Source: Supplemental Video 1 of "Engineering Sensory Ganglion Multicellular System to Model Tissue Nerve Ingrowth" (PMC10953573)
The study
The authors break adult bovine dorsal root ganglia (DRG) into micro-scale tissue units (neurons with attached satellite glial cells) and use mild hydrodynamic forces from vertical vibration to assemble them in collagen into dense ring-shaped bands. Units left randomly positioned serve as comparison. The system is built to study nerve growth towards annulus fibrosus tissue of the intervertebral disc.

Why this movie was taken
It is part of the functional description of the assembled culture, apparently after 4 days, without a depolarising stimulus being mentioned. Cells are loaded with the calcium dye Fluo-4-AM (brighter when calcium rises) and filmed by wide-field epifluorescence at 5x. Single panel; the colour bar runs from Low (dark blue/purple) to High (yellow/white). Methods give acquisition at 30 Hz, but the movie's playback speed and real duration are not stated, and no clock is printed. The scale bar's length is not given. The file repeats frames.

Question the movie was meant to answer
Does calcium change spontaneously in the tissue units, and how do any changes in different units relate in space and time?

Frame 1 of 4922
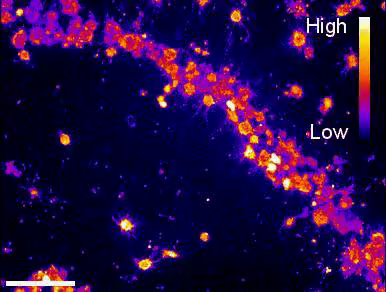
Sensory neurons and their satellite glia, freed from adult bovine DRG as small units, have been packed into a dense curved band in collagen, probably part of one assembled ring, with scattered units and small clusters lying on either side. In the intact ganglion each neuronal soma is wrapped by satellite glia, and somata make few if any synapses with each other. Neighbours can still influence one another through released ATP, potassium and glial gap junctions. Spikes open voltage-gated calcium channels in the neuron, while glial calcium comes largely from internal stores, so Fluo-4 could report either cell type. The recording asks whether calcium rises without an applied stimulus, and whether crowded units rise together, in sequence or independently.

At this moment the units differ widely in signal. Most rounded bodies in the band, probably neuronal somata, sit at intermediate levels within a dimmer matrix of probable glia and processes, while a few compact cells along its middle stretch and inner edge are near the top of the scale. Fine processes fringe the band and some isolated units, suggesting neurite or glial outgrowth. One frame cannot separate active cells from those with high resting calcium, damage or heavier dye loading, because Fluo-4 brightness is not ratiometric; only changes over time will.

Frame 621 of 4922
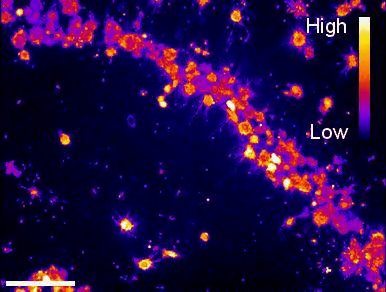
The tissue units stay quiet over this stretch. No soma or glial patch shows a calcium rise or fall that stands out from flicker, and nothing spreads along the band or between isolated units. The brightest cells along the band's middle stretch hold their level throughout, so their signal looks like steady high Fluo-4 rather than the peak of a transient. Stable high resting calcium, injury or heavier dye loading would all fit, and cells already near the top of the scale could hide a further rise.

Quiet is plausible biologically: in other preparations, most uninjured adult DRG somata rarely fire without input, although dissociation can make some spontaneously active. The silence does not yet rule out spontaneous activity. The interval lasts about 21 s if the frames are consecutive at 30 Hz, which is unconfirmed, and events as rare as one a minute could easily fall outside it.

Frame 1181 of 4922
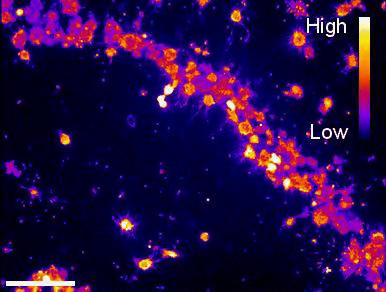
The first spontaneous calcium rise comes from a short chain of compact cells at the band's inner edge, and it appears in sequence. The outermost cell is near the top of the scale from the start; the cell touching it climbs to join it, and the neighbour nearer the band follows shortly after, while the pair stays bright. The next cell inward, the large somata beside it and the isolated units do not follow, so this is a local event and not a band-wide one.

The order fits a signal passed between touching cells, perhaps by released ATP acting on purinergic receptors or through glial gap junctions. Independent firing or a shared local disturbance could also produce it, and the outermost cell's high signal makes it a candidate source, perhaps because it is calcium-loaded or injured. The second follower lags the first by about 3 s if the frames are consecutive at 30 Hz, far slower than spike conduction over one cell width. Whether these are small neurons or glia is unclear, and saturation hides the peaks. Recovery would favour a physiological transient, whereas a lasting plateau would also fit injury.

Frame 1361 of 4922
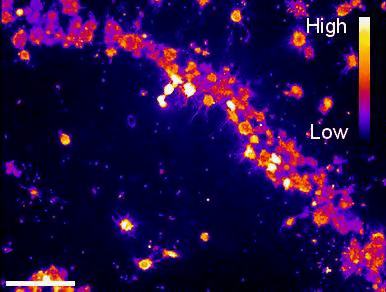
The calcium event is spreading into the band, recruiting the two cells that had not yet followed. The next cell inward along the chain and a large rounded body just across a narrow gap, probably a neuronal soma, begin to brighten at nearly the same time and climb to the top of the scale. The soma's chain-facing side leads its far side by about 100 frames, which suggests the signal arrives from there.

Recruitment across a gap weakens simple passage along touching chain cells. It favours a diffusible signal such as ATP or potassium, or a relay through glia or fine processes. A shared local disturbance remains possible. If the frames are consecutive at 30 Hz, calcium takes about 3 s to cross this one body. An action potential would open calcium channels over the whole soma almost at once, so a creeping rise fits an advancing mediator front, store release or the satellite sheath around the soma better than a single spike.

The spread is selective: the next large soma along the inner edge and the isolated units stay level. No recruited cell has recovered, so injury-related calcium overload is still open.

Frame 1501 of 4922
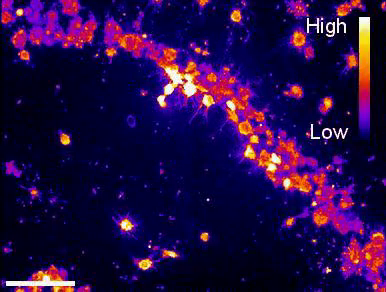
The calcium event keeps advancing through the band, now in more than one direction. Cells adjoining the chain's inner end and a small cell beside the already active soma climb toward the top of the scale. The next large soma along the inner edge, level until now, rises gradually and becomes bright late in the interval. Fine processes below these somata also brighten, as does a thin strand between the two large ones, so calcium is probably rising in neurites or glial extensions too, although glow from saturated cells adds some signal.

Neighbour-by-neighbour recruitment makes independent firing less likely. A small isolated body closer to the chain than either large soma stays level, but it is less than half a soma's width and may be debris, so its silence says little about how the signal travels. The advance takes roughly 5 s if the frames are consecutive at 30 Hz. More distant band cells stay level.

The chain's outermost cell, at the top of the scale since the start, begins to dim along its outer side while all the cells it adjoins stay bright. Early calcium clearance or loss of dye through a damaged membrane would both fit.

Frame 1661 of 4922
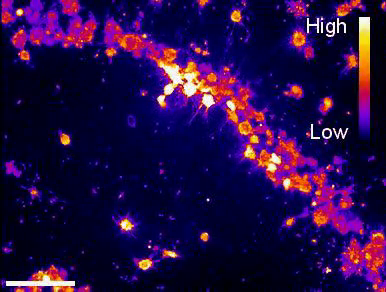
The calcium event advances by a little less than a soma's width while filling in behind its edge. The large soma along the inner edge, which was still climbing, reaches the top of the scale about midway and stays there, with its processes still bright. Calcium also rises in the tissue between and just behind the large somata, and at the band end of the chain, where the bright region lengthens along the band away from that soma. These patches are probably satellite glia, small neurons or neurites, though glow from saturated neighbours adds some signal.

Beyond this soma, the next cells along the band stay level, as do the isolated units, so the edge of the event is still sharp.

The outermost chain cell loses much of its signal, clearly on its outer side, and falls below the level it had in the quiet period. Its neighbours, recruited within seconds of each other, stay saturated. A fall this early and below the starting level is more than ordinary recovery from a transient: either a calcium-loaded cell is now relaxing, or a damaged one is leaking dye. A leaking cell would also release ATP, which could have started the spread. The other early cells remain saturated after about 5 s more (if consecutive at 30 Hz), so sustained depolarisation and slow store release remain open.

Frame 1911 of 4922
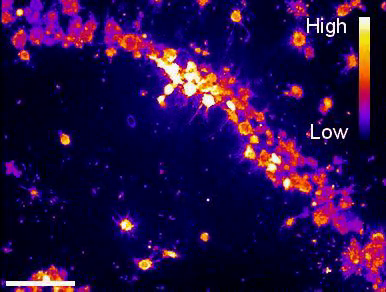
The calcium event is now moving across the band's thickness and further along it at a steady pace. A rounded cell just behind the first large soma climbs steadily toward the top of the scale, taking roughly 8 s if the frames are consecutive at 30 Hz, compared with about 3 s for the soma. Tissue behind and beyond the second large soma, deeper in the band, brightens strongly, while the tissue between the two large somata has peaked. The active strip at the chain's band end lengthens away from them, a small cell ahead of its tip begins to rise, and the ring-like cell beside the tip rises only partly.

The slower, graded climbs could reflect weaker drive at the edge or store release in satellite glia, although glow from saturated neighbours may exaggerate the smaller rises. The next cells along the inner edge beyond the second large soma stay level, as do the isolated units; the front has not yet reached them.

The outermost chain cell keeps losing signal and is now far below its starting level. The other early cells remain saturated, which fits prolonged depolarisation or sustained store release, so whatever is happening to the outermost cell is not shared by the cells it may have triggered.

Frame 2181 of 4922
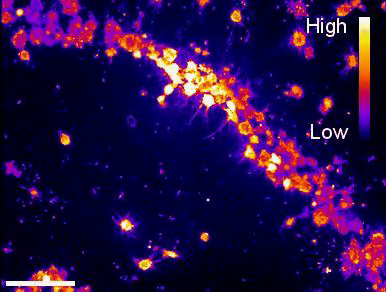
The calcium event is still spreading both ways along the band. Beyond the second large soma, the next inner-edge tissue, level until now, climbs gradually and is near the top of the scale by the end. A long, thin process curving from it into the cell-free collagen brightens while the climb is under way. Glow cannot easily explain such a line, so calcium is probably rising within a neurite or glial extension of the recruited unit. In the other direction, a small cell past the active strip saturates early in the interval, but the larger cell beside it does not yet respond. The ring-like cell and cells deeper in the band also rise further, and one of a few small bodies lying just off the band's outer edge starts to brighten late.

This takes roughly 9 s if the frames are consecutive at 30 Hz, and suits relay between coupled cells or local mediator release. The next ring-like cell down the band and the more distant isolated units stay level.

Tissue between the first two large somata and the older part of the strip look slightly dimmer, possibly early recovery. The large somata remain saturated, and the outermost chain cell sinks toward a low plateau.

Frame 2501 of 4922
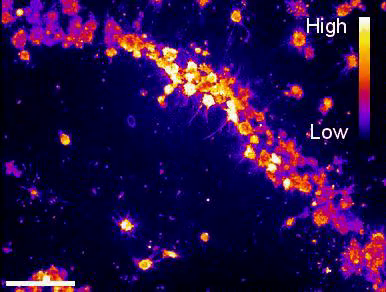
The calcium event is becoming a travelling wave with recovery behind it. The older part of the strip at the chain's band end and the tissue between the large somata fall clearly from their peaks, while the chain's second cell only begins to dim and its third stays saturated. Meanwhile the fronts still rise: the inner-edge tissue beyond the second large soma saturates with its long process still bright, and the larger cell past the strip, level until now, climbs gradually while the small cell beside it dims slightly.

The wave also leaves the crowded band. Two small bodies lying across a dim gap from its outer edge brighten strongly, one almost to the top of the scale. Glow from the band cannot explain it, because the gap between stays dark. They respond at about the same time as band cells at a similar distance from the chain, so crowding is not required. A diffusing mediator such as ATP, or thin processes crossing the gap, would both serve.

Falling calcium suggests that pumps and exchangers are clearing it, which favours a physiological transient and weakens injury overload for these cells. Recovery does not simply follow recruitment order: both large somata stay saturated, perhaps through prolonged firing, larger calcium loads or slower clearance. This takes roughly 11 s if the frames are consecutive at 30 Hz. Isolated units farther away remain level.

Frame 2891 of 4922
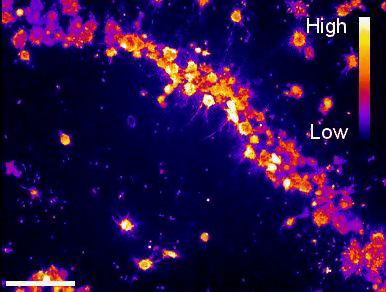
Recovery now outpaces recruitment, but the wave's core does not clear calcium simply in the order it filled. The first large soma, long saturated, falls to a mottled level around mid-interval. The second begins to dim at its centre only near the end, while the inner-edge tissue beyond it, recruited later, stays saturated. The strip and the tissue between the somata, recruited after the first soma, are already well down.

This decline suggests extrusion and store reuptake after each cell's drive ends, and makes lasting calcium overload less likely for the first soma too. The large somata lag tissue recruited after them, perhaps because of greater calcium loads, longer firing or a small surface for their volume. The long process has faded slightly while its unit stays bright; thin neurites can clear calcium quickly, though reduced glow may contribute.

The fronts creep on. The larger cell past the strip develops a brighter patch, a rounded unit on the inner edge beyond it begins to rise, and so do cells at the band's outer edge. The next ring-like cell down the band brightens clearly, mainly at its rim. The two small bodies off the outer edge reach the top of the scale. These changes take roughly 13 s if the frames are consecutive at 30 Hz. Isolated units farther from the band show no clear response.

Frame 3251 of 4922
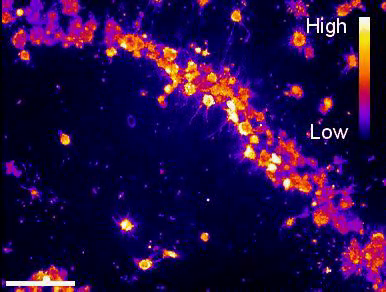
Clearance now dominates the wave's older side, while its fronts barely advance. The first large soma falls further to a mottled level, and the second, which had only begun to dim at its centre, loses more of its saturated core but stays bright. The chain and neighbouring tissue fade a little more. The larger cell past the strip stops climbing and holds its level, as does the rounded unit beyond it, so the front on that side has probably stalled with its last recruits at their peak.

On the opposite side, the inner-edge tissue beyond the second soma stays near the top of the scale, and the ring-like cell below it climbs slightly, with a smaller rise in the unit beyond. Continued relay through glial contacts or local ATP could explain this, with weaker drive at each step.

Decline over roughly 12 s (if the frames are consecutive at 30 Hz) is gradual, as expected of pumps and store reuptake following a large calcium load, although Fluo-4 saturation hides when each fall began. The two small bodies off the outer edge begin to fade from their peak, so they too made a transient. More distant isolated somata show no clear rise.

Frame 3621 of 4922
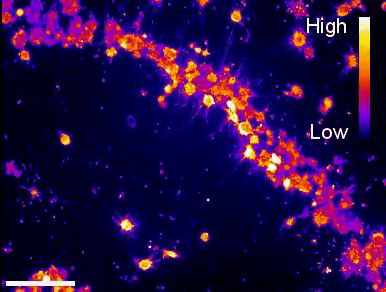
The wave has nearly stopped recruiting cells, and recovery now reaches the last inner-edge tissue that it saturated. The second large soma loses most of its remaining saturated core. The inner-edge tissue beyond begins to turn mottled in its lower part, while the upper compact cell stays near the top of the scale, as it has since the first frame. The first soma keeps falling; the chain sinks only slightly.

The ring-like cell stops climbing: its rim stays bright around a dimmer centre. Two small late responders still join. A third body in the group off the band's outer edge brightens, and part of a small cell behind the ring-like cell begins to rise near the end. The relay is probably running out because each step releases less mediator, or because a diffusing one has thinned with distance; ATP breakdown by ectoenzymes could also limit it.

This slow tail, roughly 12 s if the frames are consecutive at 30 Hz, fits pumps and mitochondria clearing a large load. Recovery follows recruitment along this edge, from first soma to second to the tissue beyond, which favours a transient over injury. The more distant isolated units remain level.

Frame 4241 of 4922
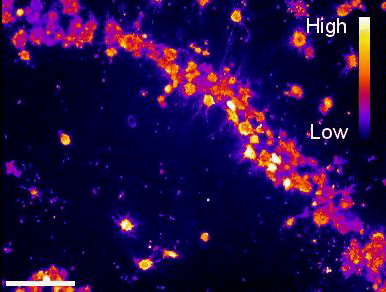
The wave's main recruits are now clearing calcium, but one more cell joins. The second large soma loses the rest of its saturated core and settles to an intermediate level. The lower part of the inner-edge tissue beyond it also falls gradually, and the ring-like cell's rim, which had been holding, dims. The first soma keeps falling at a similar pace, while the chain changes little.

Behind the ring-like cell, part of a small cell that had only begun to rise becomes bright and stays so. Its climb, about 13 s if the frames are consecutive at 30 Hz, is the slowest of the movie and starts well after its neighbours peaked. A last, weak arrival of the same signal would fit its place at the wave's edge; a separate event or damage in that cell would too.

The steadily bright isolated units argue against dye bleaching as the main cause of the fall elsewhere, so extrusion and store reuptake probably drive it. The slow tail, about 21 s on the same timing, could reflect mitochondria returning stored calcium.

The upper compact cell of the inner-edge tissue stays saturated beside its recovering neighbour. It was equally bright before the wave, so high resting Fluo-4 signal or injury is likelier than slow clearance. No second wave starts from the chain, perhaps because the trigger is rare or because stores and receptors need time to recover.

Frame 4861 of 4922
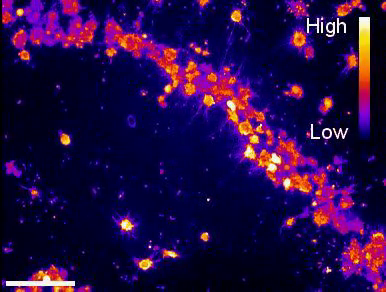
The band has almost returned to quiet, and the wave leaves only a faint tail. The lower part of the inner-edge tissue beyond the second large soma fades a little more, and the ring-like cell's rim and the second soma soften slightly. The first soma and the chain barely change, and the small bodies off the outer edge fade to near their starting level. This flattening over roughly 21 s (if the frames are consecutive at 30 Hz) suggests that most of the calcium load has been extruded or returned to stores.

The compact upper cell of that tissue keeps the high signal it had from the start, and the late small cell behind the ring-like cell also stays bright. The chain's outermost cell stays far below its starting level and its partner is lower too, which a completed transient does not explain. Dye loss from damaged cells would, though relaxation from a high resting calcium is possible. The distant isolated units and the band's other steadily bright cells do not change.

No second event starts. The movie therefore shows one local, sequential wave without a stated stimulus, with recovery in most recruited cells. This fits neuron-glia relay through contacts or released ATP, but without blockers or cell-type markers the route, and whether neurons or glia led, stays unresolved.

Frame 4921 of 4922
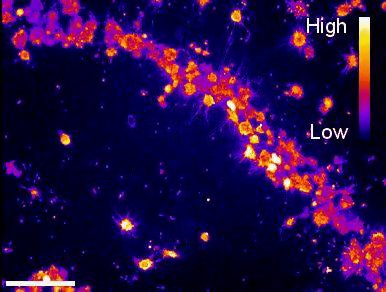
The tissue units show no further calcium change as the movie ends. The recruited cells hold the levels they had settled to, the compact upper cell of the last inner-edge tissue stays near the top of the scale, and the isolated units and their processes remain steady. The interval lasts about 2 s if the frames are consecutive at 30 Hz, so it can show neither the slow end of clearance nor whether the wave would recur.

On that timing the whole recording lasts about 164 s and the wave advanced about one large-soma width every 8 s. For somata 50-100 µm across, a guess because the scale bar has no length, that is roughly 6-12 µm/s. Cultured astrocyte waves travel at about 23 µm/s near their source and 9 µm/s farther out (PMC5640625), so the pace suits a glial or diffusing-ATP wave. It is far too slow for spikes conducted along neurites to set the pace, although neurons may still have fired when the signal reached them. A different playback speed would shift this comparison; the order of recruitment and recovery does not depend on it.

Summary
The tissue units pack neurons and their satellite glia into a crowded band where calcium signals can pass between neighbours. The band is quiet through frame 621. By frame 1181 a short chain of cells at its inner edge has risen in sequence, outermost first. By 1501 the signal has reached two large bodies, probably somata, and their processes; by 2181 it spans most of the band's thickness and has spread both ways. By 2501 it has also crossed a dim gap to small bodies outside the band. From then the core clears calcium while the edges still rise slowly; a last small cell joins between 3621 and 4241, and by 4921 only a faint tail remains. Relay through glial contacts or released ATP would explain the order, with pumps and stores probably driving recovery.

Real timing is not printed. If the frames are consecutive at 30 Hz, the movie lasts about 164 s and the wave moves about one large-soma width every 8 s. That suits a glial or ATP wave (9-23 µm/s in cultured astrocytes, PMC5640625) if the somata are 50-100 µm across.

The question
The movie answers it partly. Calcium does change without a stated stimulus: frames 1 and 621 are quiet, and the rise begins by 1181. The changes are related in space and time, because cells join in order of distance from the chain (1181-2891), though not perfectly. Recovery follows that order only loosely: the two large somata stay saturated longer than tissue recruited after them. Band cells and large isolated units farther away than about eight soma widths show no response, so activity is neither band-wide nor synchronous. The small bodies beyond the outer edge did respond, so the movie does not show that crowding is needed. In the companion Supplemental Video 2, with scattered units, one part of one cell brightens and recovers and nothing spreads. Each is one field, so frequency and repeatability are unknown. Without blockers or cell markers, the movie cannot show which cells lead or what carries the signal.

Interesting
1. The outermost chain cell starts near the top of the scale, begins to fall by 1501 while its neighbours saturate, and ends at less than half its starting level; its partner also ends lower. A damaged cell losing dye and releasing ATP could have triggered the wave. In other tissues, waves from ablated cells also spread outward and slow with distance (PMC10899329). The drop is clear, its cause is not. A ratiometric dye with a viability stain, and apyrase to destroy ATP, would test it.

2. A thin line between the band and an isolated unit beyond its outer edge becomes clearer near the band from about 2891, is strongest near 3621 and stays visible to the end. The isolated soma itself does not rise. Calcium may have entered a process lying at the wave's edge without reaching that soma. Confidence is low to moderate; neurite labelling and tetrodotoxin would test it.

3. A small cell behind the ring-like cell responds last and slowest, between about 3450 and 4241, and stays bright. It lies at the wave's limit, so it may mark the final weak arrival of a thinning mediator, or an unrelated event in a damaged cell. Longer recordings with purinergic or gap-junction blockers would separate these.

